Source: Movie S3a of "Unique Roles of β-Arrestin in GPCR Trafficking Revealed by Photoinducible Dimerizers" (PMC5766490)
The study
The authors use blue light to control the binding of β-arrestin to the β2-adrenergic receptor (ADRB2) in living HEK293 cells. The receptor is fused to CIB and β-arrestin 2 to CRY; CRY and CIB bind each other in blue light and separate in the dark. They test what this interaction does to receptor trafficking and to regulatory proteins.

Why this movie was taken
It follows Mdm2, a protein reported to regulate ADRB2 endocytosis. The HEK293 cells stably express ADRB2-CIB and a CRY-β-arrestin carrying a CLIP tag instead of mCherry, and are transfected with mCherry-fused Mdm2. Only Mdm2 is shown, in green; receptor and arrestin are not displayed. The paper identifies the large bright bodies as nuclei. Blue light (440-nm laser) is given for the whole 60 min, with no added receptor ligand described. Confocal images, one per minute, single panel, clock in minutes. Scale bar 10 µm.

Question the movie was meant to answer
Does the distribution of Mdm2 in the cell change during continuous blue light, and if so when and where?

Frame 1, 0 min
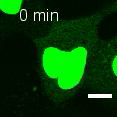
Mdm2 is an E3 ubiquitin ligase best known for restraining p53 in the nucleus, and it carries both import and export signals, so it can shuttle to the cytoplasm. From other work, β-arrestin 2 binds Mdm2 and brings it to activated ADRB2, where Mdm2 ubiquitinates arrestin and supports receptor endocytosis. Normally agonist binding and receptor phosphorylation recruit arrestin; here blue light does so by joining CRY-arrestin to ADRB2-CIB, with no added ligand. The experiment asks whether that forced contact is enough to relocate Mdm2, which could appear at the plasma membrane, on endocytic vesicles, or as a change in the nuclear pool.

At the start, Mdm2 is overwhelmingly nuclear. The central cell's large, lobed nucleus and parts of two neighbouring nuclei are filled with it, while the surrounding cytoplasm holds only a weak, diffuse pool. The plasma membrane shows no clear enrichment, and the few faint specks are too sparse to call an arrestin-dependent vesicle population. This looks like the resting distribution, with import and retention outweighing export, although overexpression may exaggerate it. The nuclear signal is saturated, so a modest loss of nuclear Mdm2 would go unseen; the dim cytoplasm is the more sensitive place to detect redistribution.

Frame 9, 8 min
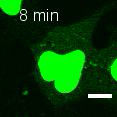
Cytoplasmic Mdm2 is starting to collect into small puncta. A single speck, absent at 0 min, stands above the central nucleus at 1-3 min; specks there come and go until, by 7-8 min, about five puncta are distinct: a cluster beside the nucleus toward the right-hand neighbour, and a few above it. They are faint and few, and the diffuse cytoplasmic pool around them is not clearly depleted.

The timing suits endocytosis. In the companion movie S1c, which shows receptor and arrestin under the same kind of light, arrestin leaves the cytosol for the plasma membrane within 1 min and shares internal puncta with the receptor from about 3 min. Mdm2 puncta follow slightly later, so these are probably vesicles where arrestin holds Mdm2 on internalized ADRB2. With receptor and arrestin hidden here, that remains an inference: light-driven CRY clustering, or vesicles brought into focus as the cell shifts, could also produce puncta. The brighter body to the lower left was there at 0 min, so light did not create it.

Unlike arrestin in that movie, Mdm2 shows no plasma membrane enrichment before the puncta, so it may join the complex late or in amounts too small to see at the surface. The nuclei remain saturated, so the source could be cytoplasmic Mdm2, newly exported Mdm2, or both.

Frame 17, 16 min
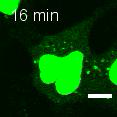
Mdm2 is now gathering on a more numerous and brighter set of cytoplasmic puncta. From 9 to 13 min faint specks appear across the cytoplasm above the central nucleus, some well out toward the cell edge. By 15-16 min many lie close above the nucleus, the brightest sit between it and the right-hand neighbour, and one flanks its left side.

This strengthens the endosome reading: arrestin held on ADRB2 by light would keep Mdm2 on internalized receptor, and early endosomes typically fuse and move inward along microtubules. Fusion or added Mdm2 could explain the brightening, but single puncta cannot be followed at one-minute intervals. CRY-arrestin clusters that capture Mdm2 remain possible.

The older body at lower left fades from view after 9 min, so focus does matter, yet a rise in several regions is harder to blame on focus alone. Mdm2 still shows no plasma membrane enrichment, and saturation still hides any nuclear loss.

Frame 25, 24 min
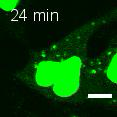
Mdm2 is being concentrated into brighter cytoplasmic bodies that occupy more of the cell. Above the central nucleus the fine specks of 16 min give way by 19-24 min to a few larger puncta, while the cluster toward the right-hand neighbour persists. Across the cell the number of bright puncta stays roughly level, about 10 to 14, but the Mdm2 signal per punctum rises by about a third, mostly after 22 min. If these are endosomes, fusion could explain the local coarsening but would only pool Mdm2 already there; the rising total suggests that light-held arrestin is still recruiting it. Growing CRY-arrestin clusters would look similar.

By 24 min puncta also dot the long arm at upper right, so the population is not simply gathering around the nucleus as inward endosome transport alone would predict. New vesicles may still be forming there, or existing ones moving outward.

The cell is also changing shape: its upper margin draws in toward the nucleus and a pointed extension forms at left. The bright punctum now at that margin therefore need not mark membrane recruitment, and Mdm2 outlines no continuous plasma membrane. The nuclei remain saturated.

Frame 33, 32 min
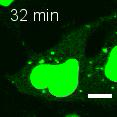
Mdm2 recruitment steps up in this interval: bright puncta rise from about 12 at 24-26 min to 17-19 at 28-29 min, stay near that level at 32 min, and carry clearly more Mdm2 in total. They increase between the two nuclei, beneath the central nucleus and toward the left extension. The diffuse cytoplasm does not brighten, so a general gain in signal is unlikely, though vesicles entering focus could contribute. Continued loading of endosomes by light-held arrestin fits; so would more CRY-arrestin condensates.

Several bodies are long-lived. The one above the left nuclear lobe can be followed to 32 min; its Mdm2 signal rises about 1.6-fold by 29 min while it comes to lie closer to the nucleus. Another, beside the right-hand neighbour's nucleus, roughly doubles its signal. The bright punctum at the upper margin also persists, remaining some 5-6 µm from the nucleus as the margin retracts, so it travels with the cell edge without spreading along it. In the upper-right arm the inner puncta fade, and the brightest one peaks at 29 min and dims by 31-32 min.

The nucleus and cell shift leftward, so single losses and gains may reflect focus. Nuclear saturation still hides any export.

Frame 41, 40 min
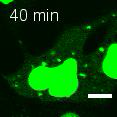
Mdm2 comes to sit on fewer but richer cytoplasmic bodies. About 14-21 bright puncta are present until 36 min, then only about 10-13 from 37 to 40 min, while the average Mdm2 signal per punctum rises by roughly 40 percent. Loss of small puncta and merging of others would both give this pattern, although the drop within a minute suggests that focus contributes. The total shows no net gain.

Large bodies are long-lived: the one above the left nuclear lobe touches the nucleus on and off, and the one beside the right-hand neighbour's nucleus persists throughout. Small puncta between the two nuclei rearrange almost every minute, as mobile vesicles crossing a thin optical section would.

In the upper-right arm, the punctum that had dimmed recovers by 35-36 min and stays bright and nearly in place. Its return to about its former level is better explained by re-entering focus than by steady Mdm2 accumulation. The upper-margin body likewise dims at 34-36 min and partly recovers by 39-40 min, so its Mdm2 was probably never fully lost. The elongated body beside the central nucleus at 40 min could be a tubular endosome, two touching vesicles or one moving during the scan.

This turnover fits endosomal traffic with arrestin-held Mdm2, without excluding mobile CRY-arrestin clusters. Mdm2 still shows no plasma membrane enrichment, and the nuclei remain saturated.

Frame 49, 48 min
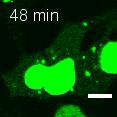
Mdm2 remains on a small set of persistent cytoplasmic bodies, with turnover but no new wave of recruitment. The largest change is between the two nuclei: the elongated body of 40 min can be followed almost every minute to 48 min. It is already compact at 41-42 min, dims briefly at 43 min, and then carries about one and a half times the Mdm2 signal it had at 40 min. An endosome rounding up and gaining Mdm2, by recruitment or by fusion with a neighbour, would explain this; a growing CRY-arrestin cluster would also fit, and the dip at 43 min is probably focus.

The body at the left nuclear lobe separates from it at about 44-46 min and lies close again by 48 min, so the contact is intermittent proximity, not evidence of Mdm2 leaving the nucleus there. The upper-right arm keeps its bright punctum, while those farther out and in the left extension fade by 47-48 min, through inward transport, Mdm2 loss or focus.

The lower neighbour's nucleus, entering further into view, is dimmer and unsaturated, with uneven Mdm2. It could reveal nuclear loss, but its changing position prevents a fair comparison yet. Mdm2 still does not line the plasma membrane.

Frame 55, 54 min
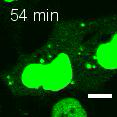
Mdm2 stays on its persistent cytoplasmic bodies, while smaller ones keep trafficking around them. The large body between the two nuclei lasts the whole interval. A small punctum appears beside it around 51-52 min and is still separate at 54 min, so this could be endosomes docking before fusion, but no fusion is visible. Nearer the right-hand neighbour's nucleus, a bright body breaks into faint specks by about 50-52 min, through fission, dispersal or loss of focus.

Puncta return to the left extension, brightening from about 51 min to form a pair by 53-54 min. The earlier fading there was therefore probably movement or focus rather than a lasting shutdown of recruitment. The upper-right arm broadens and keeps its bright punctum, without Mdm2 lining its edge.

The lower neighbour's nucleus now shows Mdm2 through the nucleoplasm, with dark gaps that are probably nucleoli. It does not visibly dim as more of it enters view, giving no sign of large-scale export, though its starting level is unknown.

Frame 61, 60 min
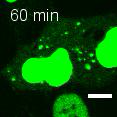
After an hour of light, Mdm2 is still on mobile cytoplasmic bodies, and their number rises late, from about 13 bright puncta at 54 min to 17-21 at 57-60 min. Between the two nuclei, a handful at 54 min becomes a denser group by 58-60 min, and more appear in the upper cytoplasm. Continued recruitment by light-held arrestin is probable, although fission or vesicles entering focus could contribute.

The body above the left nuclear lobe moves steadily outward, ending about 3 µm farther from the nucleus, and a smaller punctum beside it moves out too. Since the upper cytoplasm is spreading, both may be carried with it as well as by motors. The large inter-nuclear body briefly resolves into two similar parts at 59 min and is one body again at 60 min, so its parts may be touching endosomes that separate and overlap; the small punctum on its far side stays separate, so fusion is not shown.

Overall, Mdm2 redistributes to cytoplasmic puncta within minutes and stays there under continuous light, without plasma membrane enrichment. In the companion movie S3b, similar puncta disappear within about 15-20 min of the light being turned off, so persistence here probably depends on light. The lower neighbour's nucleus shows no obvious loss, but saturation elsewhere leaves export unresolved.

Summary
Mdm2 shuttles between nucleus and cytoplasm, and in other work arrestin binds it and can drive its export after receptor activation (PMC11395016). Here blue light should hold CRY-arrestin on ADRB2-CIB without ligand, so Mdm2 reports what that forced complex recruits. At 0 min Mdm2 fills the nuclei, with a weak, diffuse cytoplasmic pool. A single speck is present from 1 min, about five puncta are distinct by 7-8 min, and about a dozen by 11-16 min. From 16 to 24 min the number is steady while each carries more Mdm2; at 28-33 min both number and total signal step up. From 37 min fewer, richer bodies remain, some followed for many minutes while smaller ones come and go, and at 57-60 min the puncta become more numerous again. Endosomes carrying ADRB2, arrestin and Mdm2 are the probable explanation, since in companion movie S1c most internal arrestin puncta also carry receptor; fusion and continued recruitment could enlarge some. CRY-arrestin clusters that trap Mdm2 are less likely but not excluded. Mdm2 never visibly lines the plasma membrane, and the central nucleus stays strongly loaded throughout.

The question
Yes: Mdm2 redistributes within the cytoplasm, from a diffuse pool to puncta, beginning within the first 8 min and lasting to 60 min. Comparing 0 with 16 min shows the onset; 32, 48 and 60 min show persistence, movement and the late rise. Companion movie S3b supplies the dark comparison: puncta absent in the first minutes build up under light, are still present at 30 min, and once light stops fall to a few by 44 min and to none by about 52 min. Together the movies support light dependence, although no cell without CRY or CIB is shown. The nuclear part of the question stays open: saturated nuclei could hide a modest export, and the unsaturated lower nucleus enters too late to supply a baseline. Arrestin reaches the membrane within 1 min in S1c, yet Mdm2 shows no matching enrichment; weak or brief recruitment could be missed. Receptor and arrestin are not shown in this cell, so endosomal identity is inferred.

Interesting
1. The central nucleus changes from a heart shape, about 19 by 17 µm, to an elongated, two-lobed form, about 23 by 14 µm, as the cell margin retracts and later spreads. Cytoskeletal forces probably deform it; rotation or blue-light stress could contribute. The change is clear, its cause uncertain. Actin and lamin imaging, with cells lacking CRY under the same light, would test this.

2. The lower cell's nucleus holds less Mdm2, with dark gaps that are probably nucleoli, and few or no puncta are evident around it. Puncta formation may depend on Mdm2 dose, though little of that cell is visible. My confidence is low. Unsaturated imaging across expression levels, with a nucleolar marker, would test it.

3. Large bodies persist while small ones turn over, and two puncta above the nucleus move outward together late, as the upper cytoplasm spreads. This could reflect endosome maturation, recycling, condensate growth or bulk movement of cytoplasm. Persistence is well supported, identity is not. Rab5, Rab7 and Rab11 markers, faster volume imaging and photobleaching would separate these.

